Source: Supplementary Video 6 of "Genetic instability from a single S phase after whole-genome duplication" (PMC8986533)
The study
The authors make tetraploid cells from the diploid human line RPE-1 and compare them with diploid cells in the first interphase, looking at DNA damage, DNA replication and protein content.

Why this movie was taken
It is one of four live-imaging movies of DNA replication (diploid and tetraploid, without and with drug). This one is the tetraploid cell treated before S-phase entry with 160 nM palbociclib, a CDK4/6 inhibitor, at a low dose used to extend G1. The cell stably expresses a PCNA chromobody (TagRFP, shown in cyan), which labels PCNA in the nucleus; foci mark active replication sites. In the analysis, S phase is timed from when nuclear PCNA fluorescence is first detected until it is no longer detected. Spinning-disc z-stacks, 0.5 µm steps, 40× objective, every 15 min. No clock is printed. Scale bar 5 µm. The small box at top right seems to be a software overview of the same field (not explained). How tetraploidy was induced is not stated for this movie.

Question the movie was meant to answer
In a tetraploid cell given a longer G1, how do PCNA signal and the number, size and timing of replication foci behave through S phase?

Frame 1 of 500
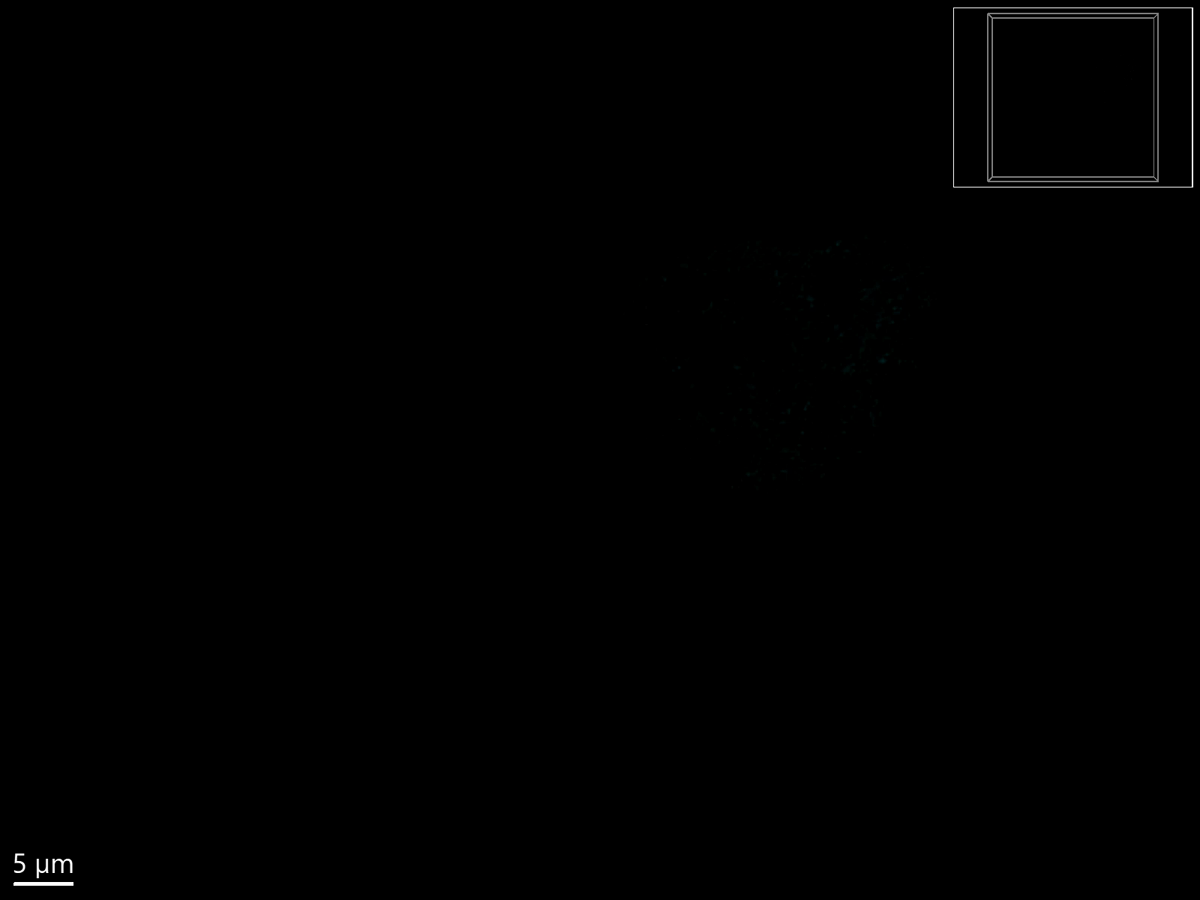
The nucleus of a tetraploid RPE-1 cell sits at, or just before, the G1/S boundary, with almost no PCNA loaded on its DNA yet. PCNA is the ring-shaped clamp that encircles DNA and tethers polymerases at replication forks. The TagRFP chromobody binds it, so clustered forks should appear as foci against the unbound nuclear pool.

In G1, CDK4/6–cyclin D phosphorylates Rb, freeing E2F to drive genes for replication factors, including PCNA itself. Origins are licensed with MCM helicases during the same period, then fired by CDK2 and DDK. A cell that has doubled its genome needs roughly twice these components. If it enters S phase before making them, too few forks may be supported. Low-dose palbociclib slows Rb phosphorylation, and the movie asks whether the added G1 time changes how the foci appear, grow and disappear.

Here, only very faint, tiny specks scatter across an area about 20 µm wide, probably the nucleus, slightly denser along one side, with no bright foci. They may be the first forks firing in early-replicating chromatin, or weak signal from unbound chromobody near the display threshold. Only a rise in later frames can separate these.

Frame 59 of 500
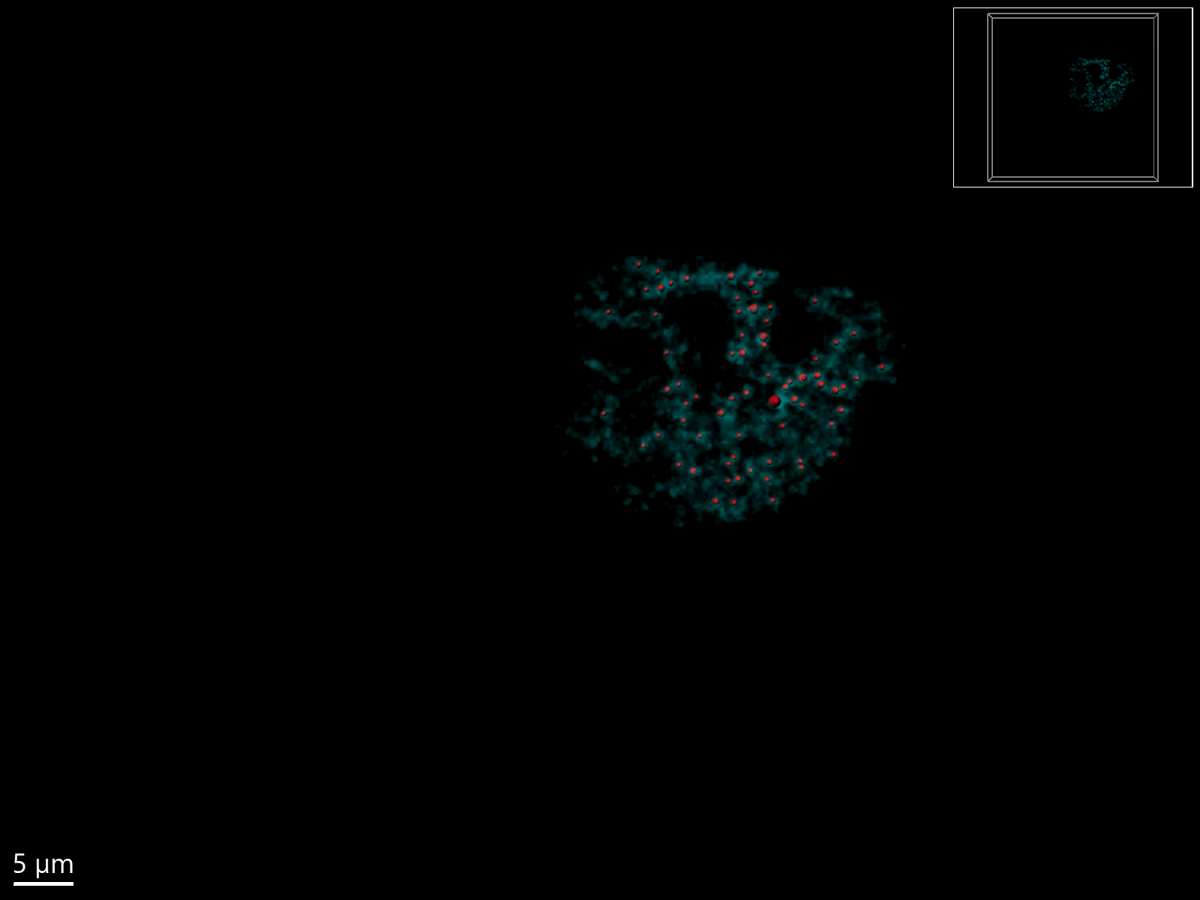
The tetraploid cell has entered S phase and is loading PCNA at many replication sites, so the low palbociclib dose has not blocked Rb inactivation and origin firing. The nucleus stays almost dark at first, then fills abruptly with small PCNA foci, as expected if rising CDK2 and DDK activity fires many licensed origins together. The signal then thickens more gradually into a dense meshwork, with about seventy marked foci by the end (the dots are probably software detections) and one larger focus near the nuclear centre. E2F-driven PCNA synthesis may add to the brightness, but the punctate texture argues for clamps loaded on DNA rather than only a bigger free pool.

The foci spread through the nuclear interior and spare several rounded regions, probably nucleoli. In other mammalian cells this distribution marks early S phase, when open, gene-rich chromatin replicates. The faint initial specks therefore fit a nucleus just before this burst. The untreated tetraploid in the study's companion movie shows no more than about five marked foci over the same frames, which fits a benefit from the longer G1, although it is a single cell and detection settings may differ.

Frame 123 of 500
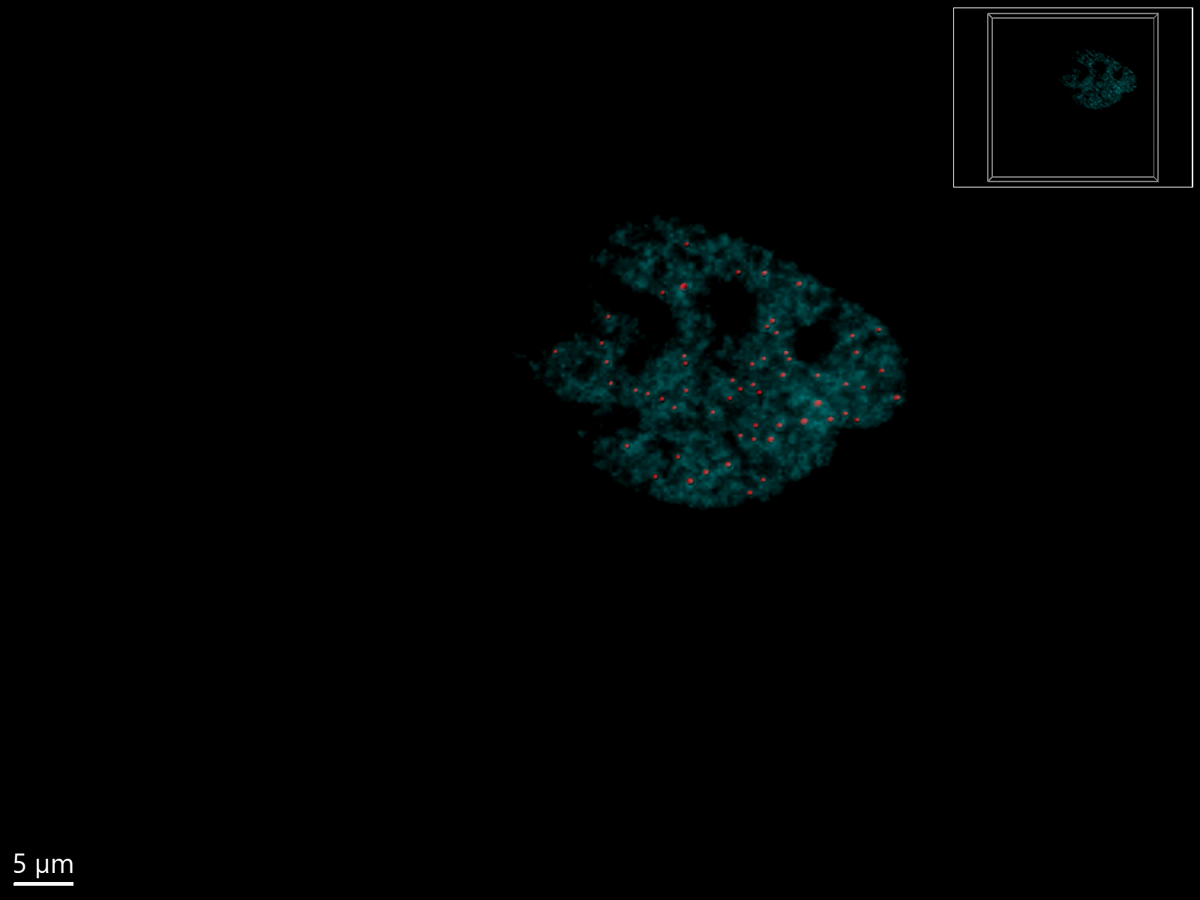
The tetraploid nucleus is still in an early-S-type programme and keeps building up PCNA, with no switch yet to late-replicating chromatin. The coarse, patchy meshwork fills in gradually into a finer, more even texture that reaches a clearer nuclear edge, while the marked foci stay small, scattered and similar in number. Many forks too close together to resolve, plus a growing pool of unbound PCNA, could both produce this, and the smoother texture gives the free pool more weight than I allowed before.

The apparent nuclear area increases, partly because dim margins now pass the display threshold, though real growth during S phase is likely too. The rounded gaps persist with sharper borders, supporting nucleoli, while clefts open to the edge suggest a lobed nucleus. PCNA does not gather in rims around nucleoli or at the periphery, as mid-S patterns do in other mammalian cells. The larger central focus noted earlier did not last; similar ones come and go elsewhere, so it was not a stable replication site.

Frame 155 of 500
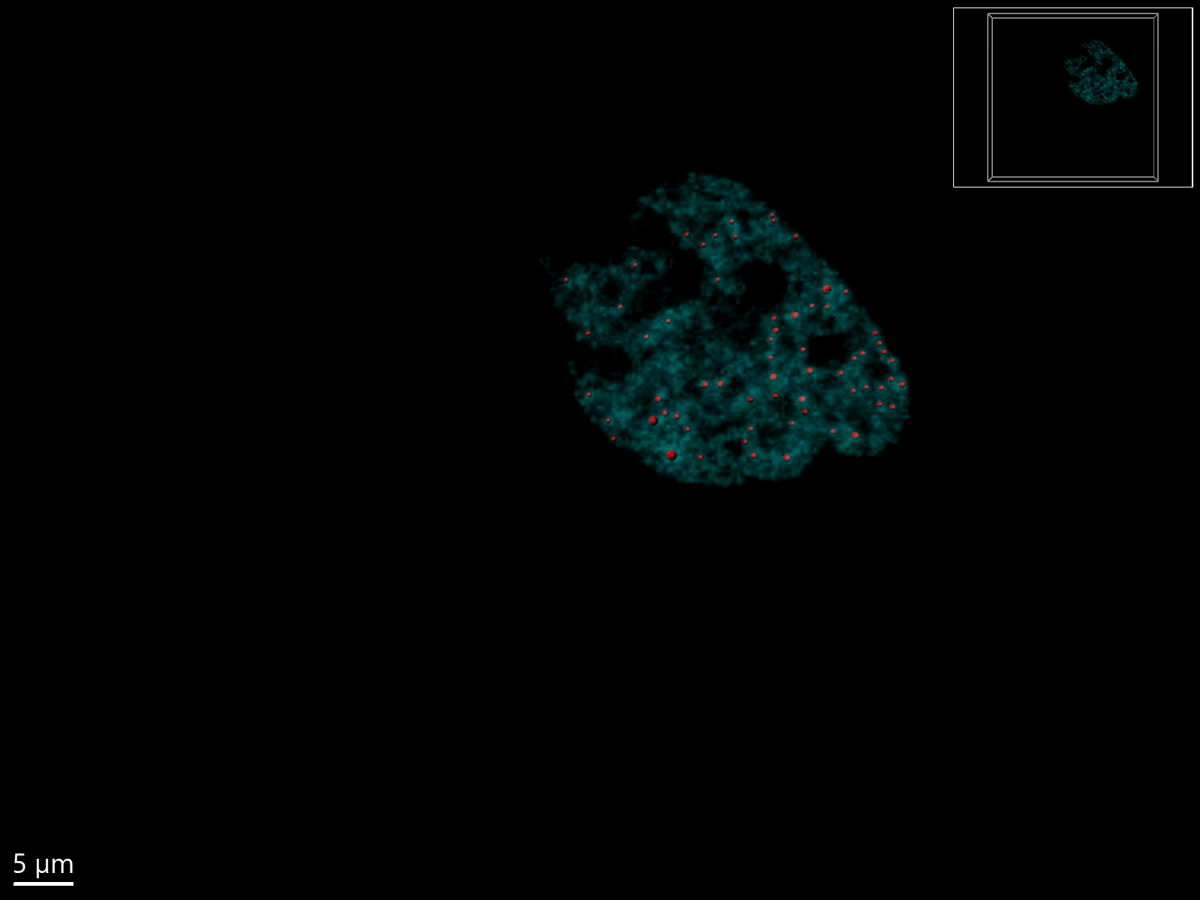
The tetraploid nucleus sustains widespread replication with an early-S-type pattern, and PCNA is still spread through the interior as a fine meshwork. The signal is no longer clearly brightening, so clamp loading and unloading may be near balance. The marked foci become more numerous midway, then fall back to about the starting number, which is too brief to count as a new wave of origin firing. In other mammalian cells, forks finish a domain within about an hour while neighbouring domains start, so some of this turnover may be real, though foci near the detection threshold would also flicker.

Two larger foci now lie near one margin and several small ones line the opposite edge. These could be the first hint of peripheral, later-replicating chromatin, but only persistence would show it. The nucleus also turns by roughly 25 degrees and reshapes, and PCNA-containing chromatin fills part of one marginal cleft. The rounded gaps move with the nucleus, keeping their relative positions as nucleoli would, and still lack PCNA rims.

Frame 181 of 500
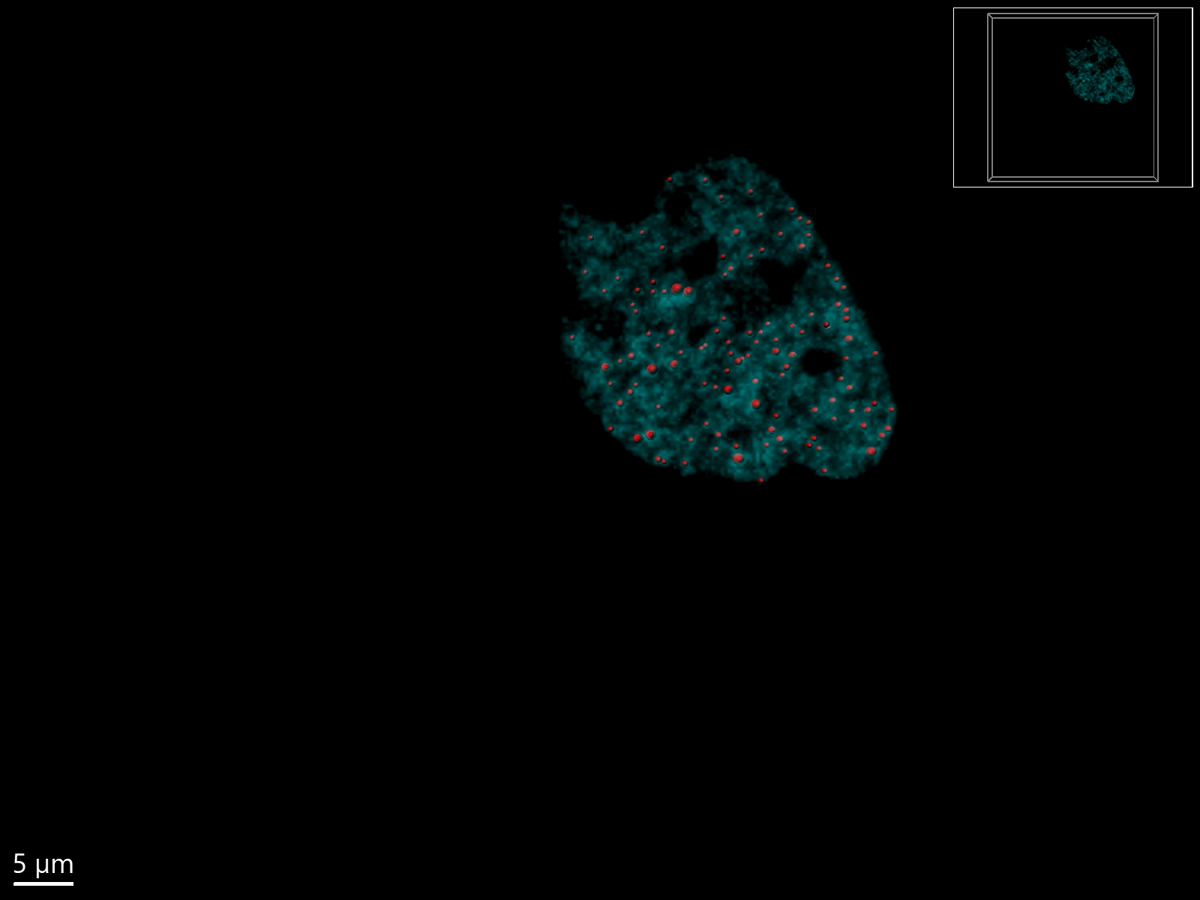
The tetraploid nucleus appears to increase the number of active replication sites, with marked PCNA foci nearly doubling. Most of the rise comes in a single step midway, and it then holds to the end, unlike the earlier brief surge. It begins before the surrounding meshwork brightens noticeably, so a larger unbound PCNA pool alone explains it poorly, though more compact fork clusters could also be easier to detect. Rising CDK2 activity and firing of neighbouring origins are likely drivers. This is what an adequate supply of replication factors would allow. The untreated tetraploid in the companion movie shows only one or two marked foci at this stage, which points the same way, but one cell per condition cannot prove it.

New foci appear mainly throughout the interior, which weakens my hint of a shift to peripheral, later-replicating chromatin. Most foci remain small. A few larger ones appear, and some last between successive time points, while the pair at one margin is lost. The meshwork ends slightly brighter, so my suggestion of balanced loading was premature. The probable nucleoli persist without PCNA rims, consistent with a continuing early-S-type pattern.

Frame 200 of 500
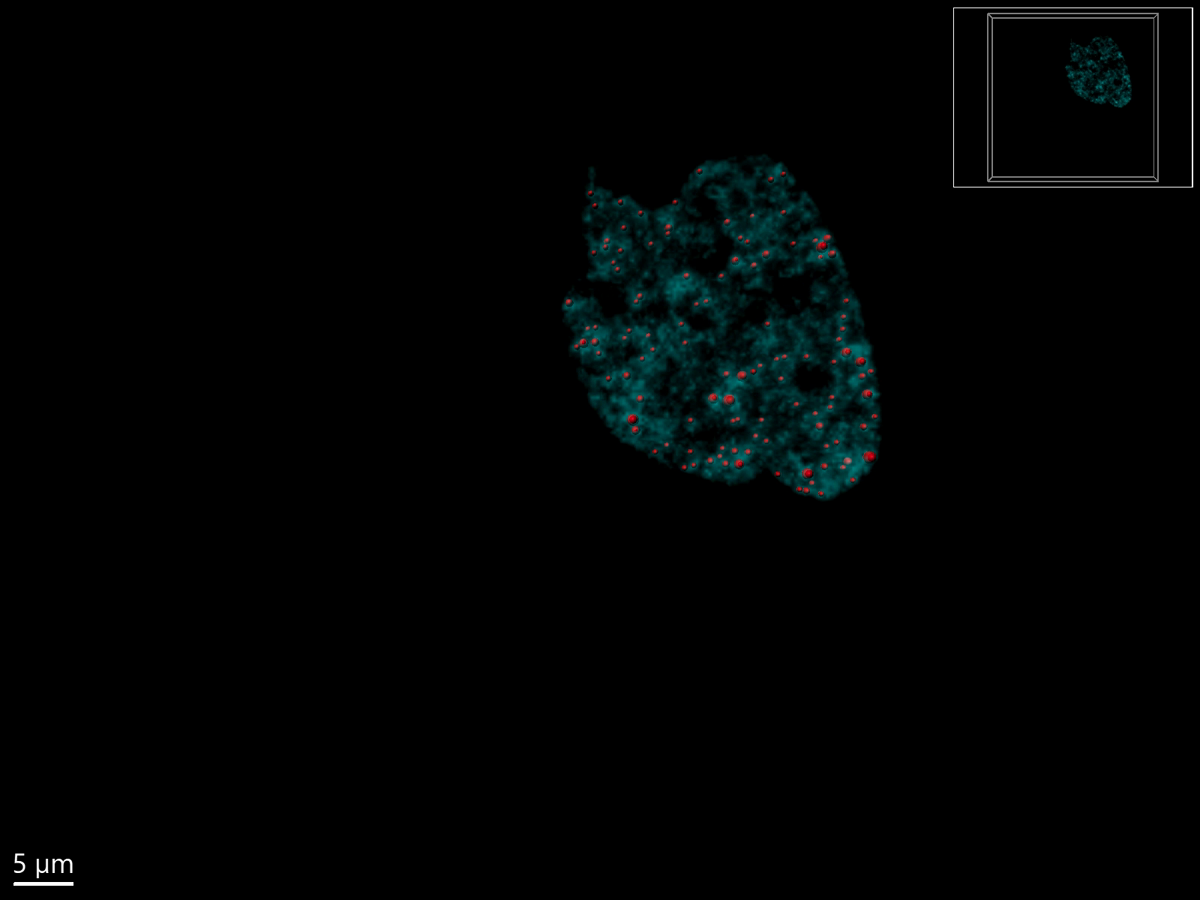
The tetraploid nucleus is probably beginning to leave its early-S programme, with replication shifting from a near-uniform field toward fewer, more concentrated domains. The PCNA meshwork dims and breaks into patches separated by darker gaps, while marked foci stay roughly as numerous as before. The earlier rise in foci has therefore levelled off rather than continued.

More of the larger foci now lie along the nuclear edge, and PCNA there dims less than in the interior. Two clusters at the edge, one beside a probable nucleolus, remain in similar places across successive time points, which makes flicker a weaker explanation and revives the hint of peripheral replication I had set aside. In other mammalian cells, early domains finish and release PCNA, which then reloads in later-replicating chromatin at the periphery and around nucleoli. Interior foci remain common and no convincing perinucleolar rims have formed, so any shift is partial. The nucleus turns by about ten degrees but keeps its width and projected area, so crowding at its margins does not explain the edge foci. Photobleaching could contribute to the dimming.

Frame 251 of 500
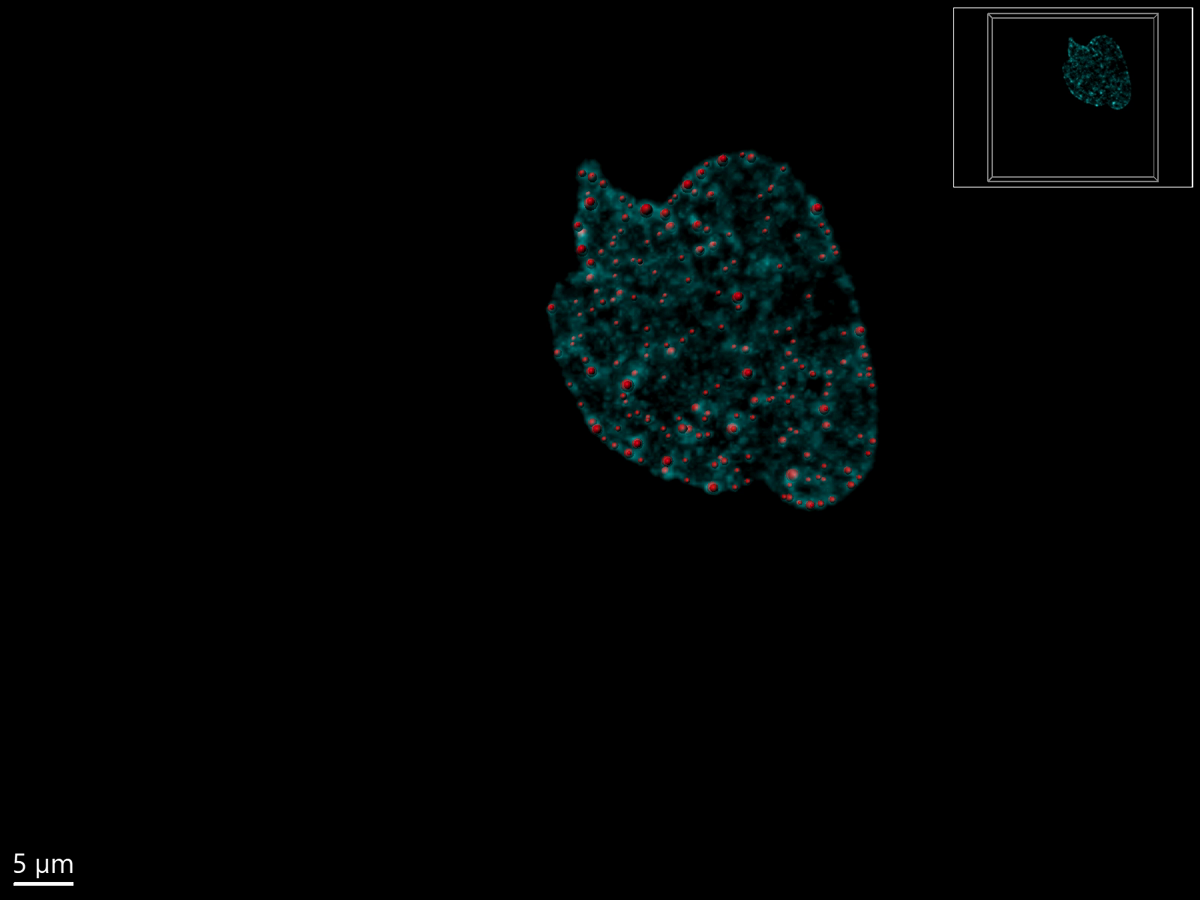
The tetraploid nucleus is moving into a mid-S-like programme, with PCNA loading onto later-replicating chromatin at the nuclear edge while interior replication continues. Small foci build up along the margin over several time points until they bead much of the outline, including the pointed lobe, and larger foci join them. PCNA at the rim becomes nearly as bright as in the interior. Total foci also rise, from about 115 to 186, while the meshwork keeps a similar average brightness and resolves into discrete spots. Clamps released from finished early domains are probably being reloaded at new forks; bleaching would not add foci or move signal to the edge. The nucleus spreads by about a tenth in projected area, so crowding does not explain the edge foci.

Several rounded gaps become harder to see, the clearest one only near the end. PCNA-loaded chromatin may now cover nucleolar surfaces, or the nucleoli may have shifted in depth. One lobe ends with a PCNA ring around a small dark centre, possibly a first perinucleolar rim, but it needs to persist. Many simultaneous foci suggest that replication factors are not yet limiting.

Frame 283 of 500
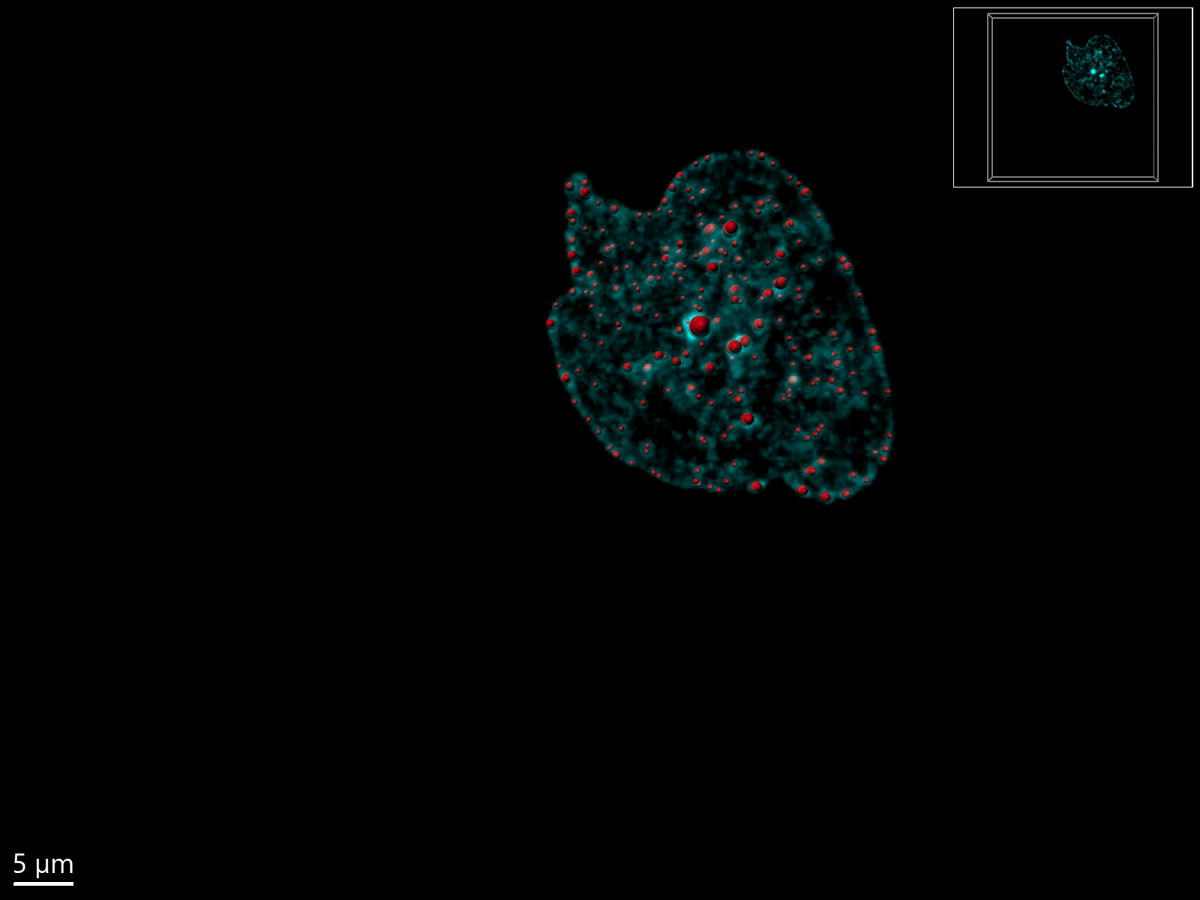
The tetraploid nucleus is advancing into a mid-to-late S-like programme, with replication concentrating in a few large central domains while many small sites stay active. Larger PCNA foci first multiply in the middle of the nucleus, then two of them enlarge strongly. One keeps growing into the brightest focus so far, while its neighbour shrinks. Its steady growth over successive time points sets it apart from the transient central foci seen earlier.

In other human cells, compact heterochromatin replicates late and synchronously, crowding many forks into large foci. Pericentromeric satellite blocks or an inactive X are plausible guesses here. PCNA also gathers at DNA repair sites, so a damage marker would be needed to exclude that.

Small foci still bead the nuclear edge, supporting peripheral replication, while PCNA-poor gaps widen elsewhere, as expected where domains have finished. The ring in the lobe breaks into scattered foci, so it was not a stable perinucleolar rim.

